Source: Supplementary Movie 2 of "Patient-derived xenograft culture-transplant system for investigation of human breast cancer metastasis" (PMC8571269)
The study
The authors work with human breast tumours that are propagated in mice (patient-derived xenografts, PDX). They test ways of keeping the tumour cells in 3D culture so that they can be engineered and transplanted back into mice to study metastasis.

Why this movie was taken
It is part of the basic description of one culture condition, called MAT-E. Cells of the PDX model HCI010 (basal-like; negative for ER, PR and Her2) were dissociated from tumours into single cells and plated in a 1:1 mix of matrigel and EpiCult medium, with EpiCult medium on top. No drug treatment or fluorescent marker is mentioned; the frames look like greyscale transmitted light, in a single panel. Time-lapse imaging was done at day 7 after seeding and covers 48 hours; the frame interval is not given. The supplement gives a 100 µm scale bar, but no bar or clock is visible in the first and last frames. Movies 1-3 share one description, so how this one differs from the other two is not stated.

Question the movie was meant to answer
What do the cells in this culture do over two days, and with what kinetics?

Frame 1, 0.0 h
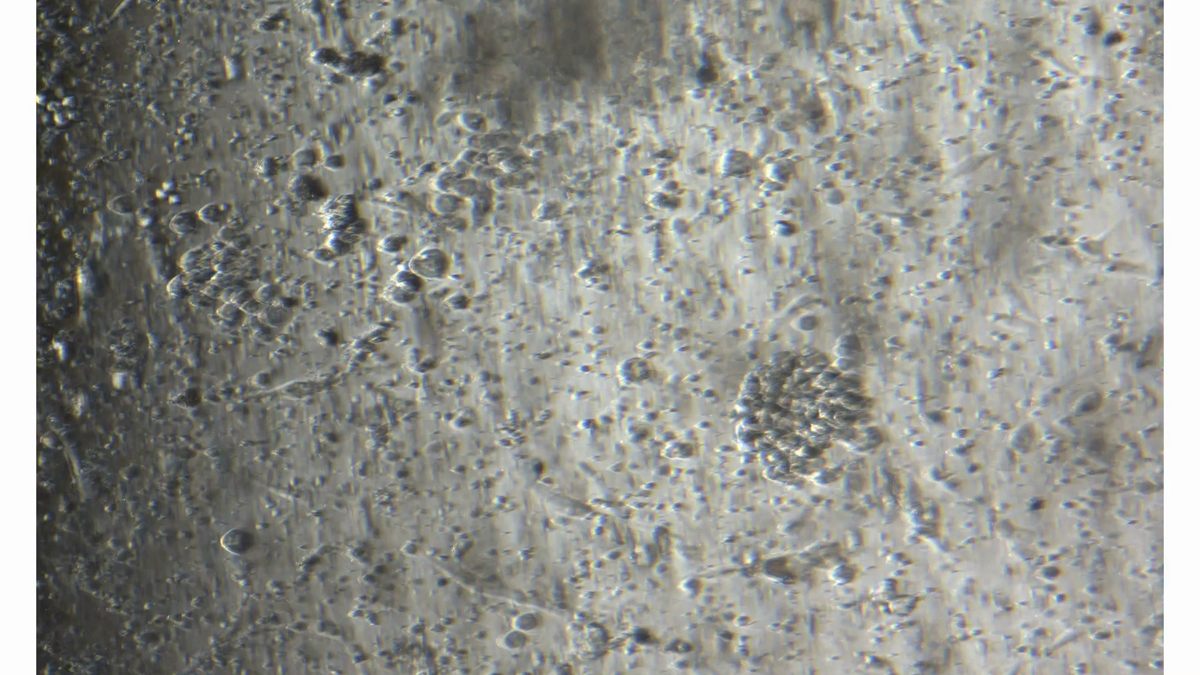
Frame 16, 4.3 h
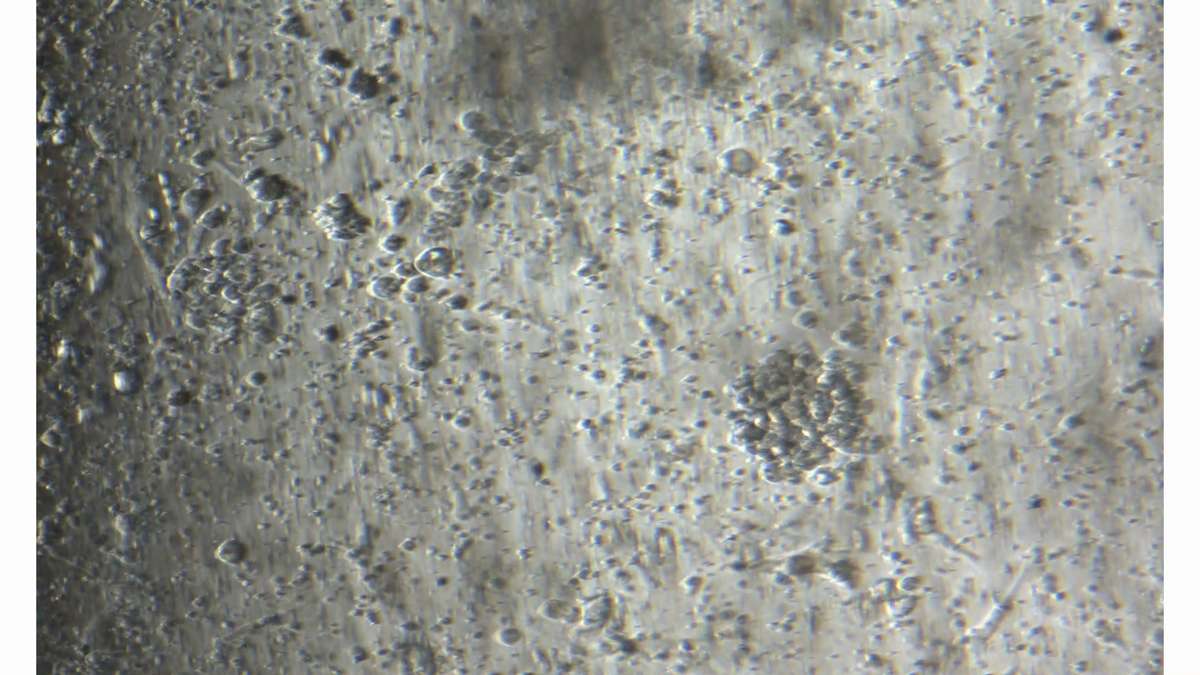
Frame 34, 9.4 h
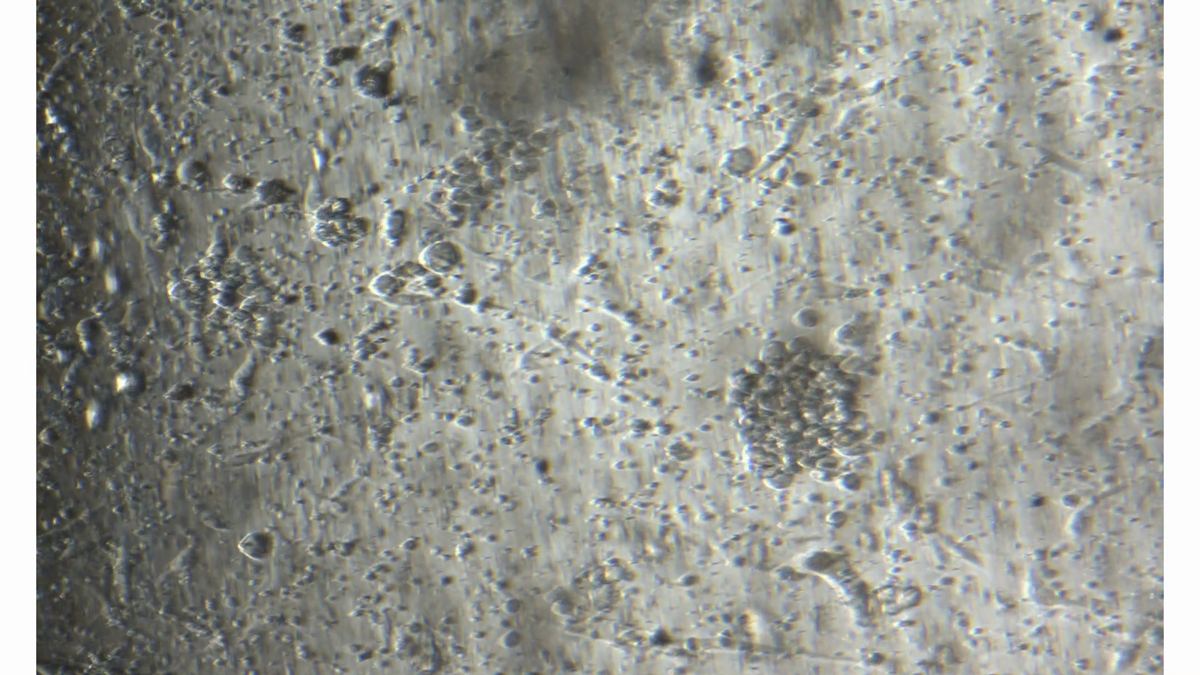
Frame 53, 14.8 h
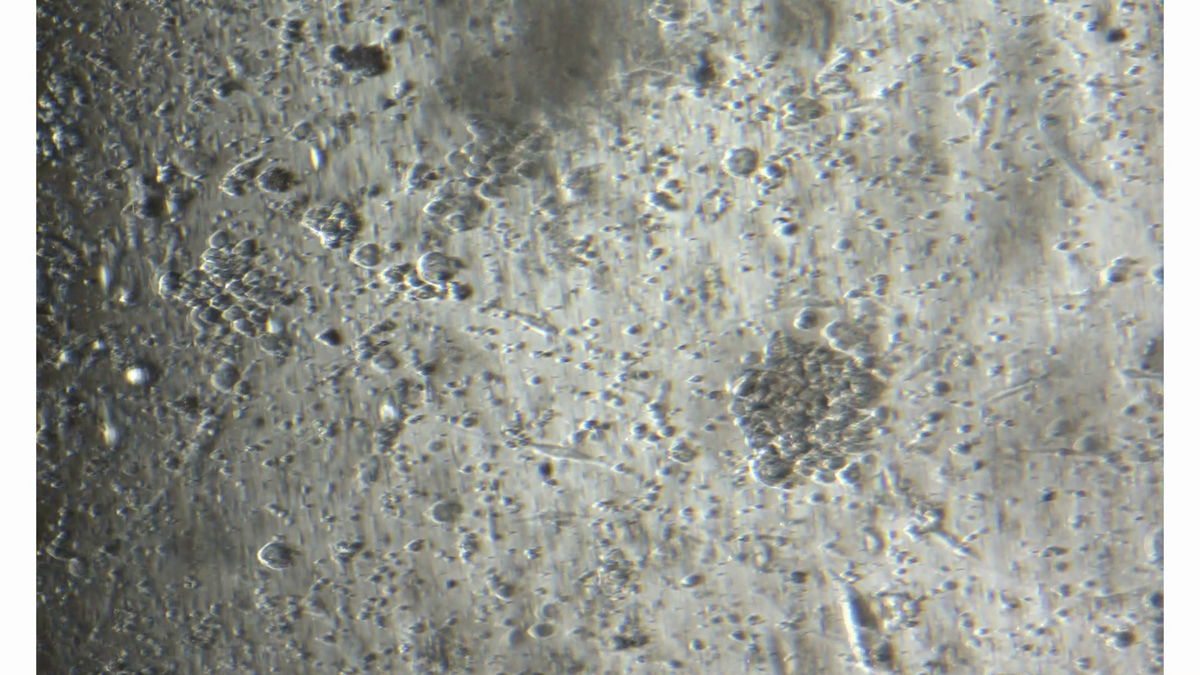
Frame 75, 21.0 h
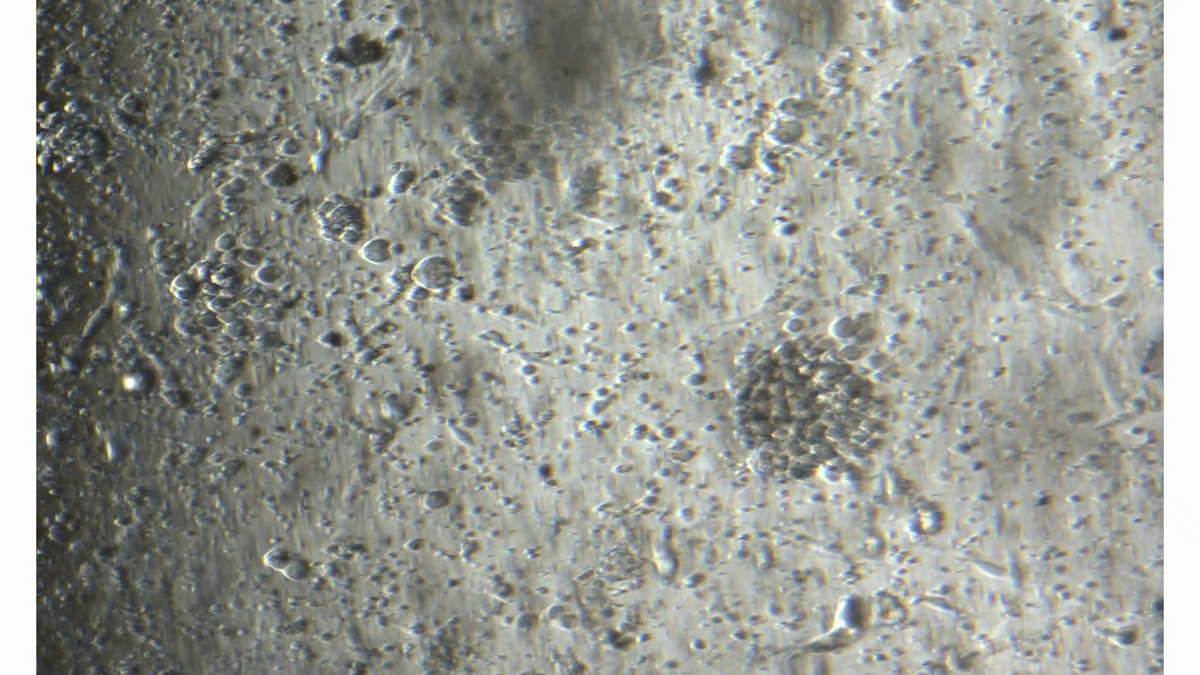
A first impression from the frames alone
The dense colony seems to absorb a stationary satellite body, which loses its smooth outline as it joins. Seen: a pale or dark satellite sits at nearly the same place just above the margin from the start. At 13.6-21.9 h it is pale and low in contrast. At 23.3-27.3 h it is a smooth, bright-rimmed sphere clearly larger than the colony's cells and touching the margin. By 28.7-30.1 h it can no longer be told from colony cells. Inference: the colony grew out to the satellite and took it in, so part of the 1.8-fold area gain is accretion rather than division. The loss of the smooth outline on joining resembles the late merger of the smooth and ragged clumps, which would make two examples of relaxation linked to fusion. The notes counted only the late one. The satellite may not be the same object throughout, and focus contributes.

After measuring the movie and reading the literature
Small cell cluster beside tumour colony loses outline
In one event in one movie, a small multi-lobed body beside a growing breast-tumour colony rounds up, sheds a lobe, and then loses its smooth outline within about half an hour where it touches the colony; the movie cannot show whether it was absorbed, covered over or died, and it is too small to explain the colony's growth.

Absorption needs depth, labels and a death marker, none of which this single-plane, unlabelled movie has. What follows concerns one body in one of three movies.

The first reader saw a stationary body above the dense colony become a smooth sphere and vanish into it. A body is there and nearly stationary, with sampled drift of about 2 px or less. Its history is more complicated. At the first frame it is a stack of lobes touching the colony. A bright gap opens at about frames 25-31 and later closes. At frames 43-49 it loosens into three or four round units, and by 51-54 it is a smooth ovoid. At frames 79-83 one lobe separates, and a rounded body in its place is still outside about ten hours later.

The remaining smooth body lasts about six hours, then changes within 34 min: intact at 29.25 h, furrowed at 29.54 h, ragged at 29.82 h. Focus elsewhere is stable. Against a special event, 16 of 169 steps in this patch are larger, and a count of bright rim pixels falls gradually. The body did not move inward then: it still matches its earlier position within 2 px to frame 109, while granular texture covers its lower left and a pale part stays visible. After that it cannot be tracked. The edge later retreats, so the colony did not simply grow over it.

I favour a small cell group being incorporated or enveloped by colony cells (about 45%). Death or rupture (about 25%) and simple occlusion by cells in another plane (about 15%) fit much of the same evidence; about 39% of cells in this culture stain for annexin V or PI.

The wider claims do worse. By hand outlines the colony roughly doubles in area, and the body equals 4-8% of that gain, although 10-23% of the gain up to the event. Nor is this relaxation on fusion: rounding came hours earlier, and losing an outline is the reverse.

In one of two other movies (Movie 3) a clump becomes bridged to its colony; in Movie 1 a side lobe is attached throughout. Neither shows abrupt outline loss, but sampling every 10-12 frames could miss it.

The passages, figures and supplements read describe only sphere growth. Coalescence of breast tumour aggregates in Matrigel is known (PMC4366230). Only the abrupt outline loss would be new, and it is one unexplained event.

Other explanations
(a) Death or rupture of the smooth body at the margin (about 25%). FOR: smooth to furrowed to granular in two frames, pale remnant, later retreat of the edge; only about 61% of cells are negative for annexin V and PI in this culture. AGAINST: the body's position and much of its pattern persist to frame 109 (correlation 0.74); no separate debris cloud. No death marker, so untested.
(b) Occlusion only: colony cells pass above or below the body in another plane (about 15%). FOR: body stays within 2 px while texture covers part of it, and a smooth oval is visible again at about frames 121-125. AGAINST: later no separate body is seen; single plane, so untested.
(c) Bud or protrusion of the colony itself (about 10%). FOR: contact at frame 1. AGAINST: bright gap at about frames 25-31.
(d) The body alone leaves the focal plane (about 5%). FOR: a blurred part remains. AGAINST: the field's focus is stable.
(e) A single mitotic cell: rejected as the whole account, since the smooth state lasts about 6 h and began as several lobes; a division within the group is not excluded.

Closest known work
PMC4366230 (opened at matching passages) is nearest: 3D time-lapse DIC of breast tumour lines and fresh tumour cells in Matrigel, where aggregates grow and then coalesce from about 100-140 h. Same: neighbouring tumour-cell aggregates joining in Matrigel within days. Differs: z-stacks, other cells, larger aggregates. What would be left as new is only the abrupt loss of a smooth outline in this PDX, seen once and not explained.
PMC5338862 (opened at matching passages): melanoma cells coalesce in the same gel, sooner and also as single cells; restates coalescence of clonal breast-derived aggregates.
PMC6590889 (abstract only): fibroblasts speed coalescence of MDA-MB-231.
PMC8120216 (abstract only): ex vivo clustering of TNBC cells from PDX, not a growing embedded colony.
PMC7387529 (abstract only): spheroid fusion departs from a liquid-drop model; non-tumour cells.

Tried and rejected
Two threshold segmentations leaked and were discarded. A rim-brightness count declined gradually instead of stepping, which does not support an abrupt change; it mixes in other bright pixels of the box. The patch decorrelation step is above its local baseline but exceeded by 16 of 169 steps. Template tracking of the body failed after frame 110. First crops covered the lower margin by mistake: another smooth body there became lobed at about frames 96-100, and a second rounded body moved off the margin at frames 98-101, so smooth marginal bodies are not special to this site and some leave. The late merger of the two left-hand clumps was not re-analysed. Searches on rupture and on relaxation gave nothing closer.

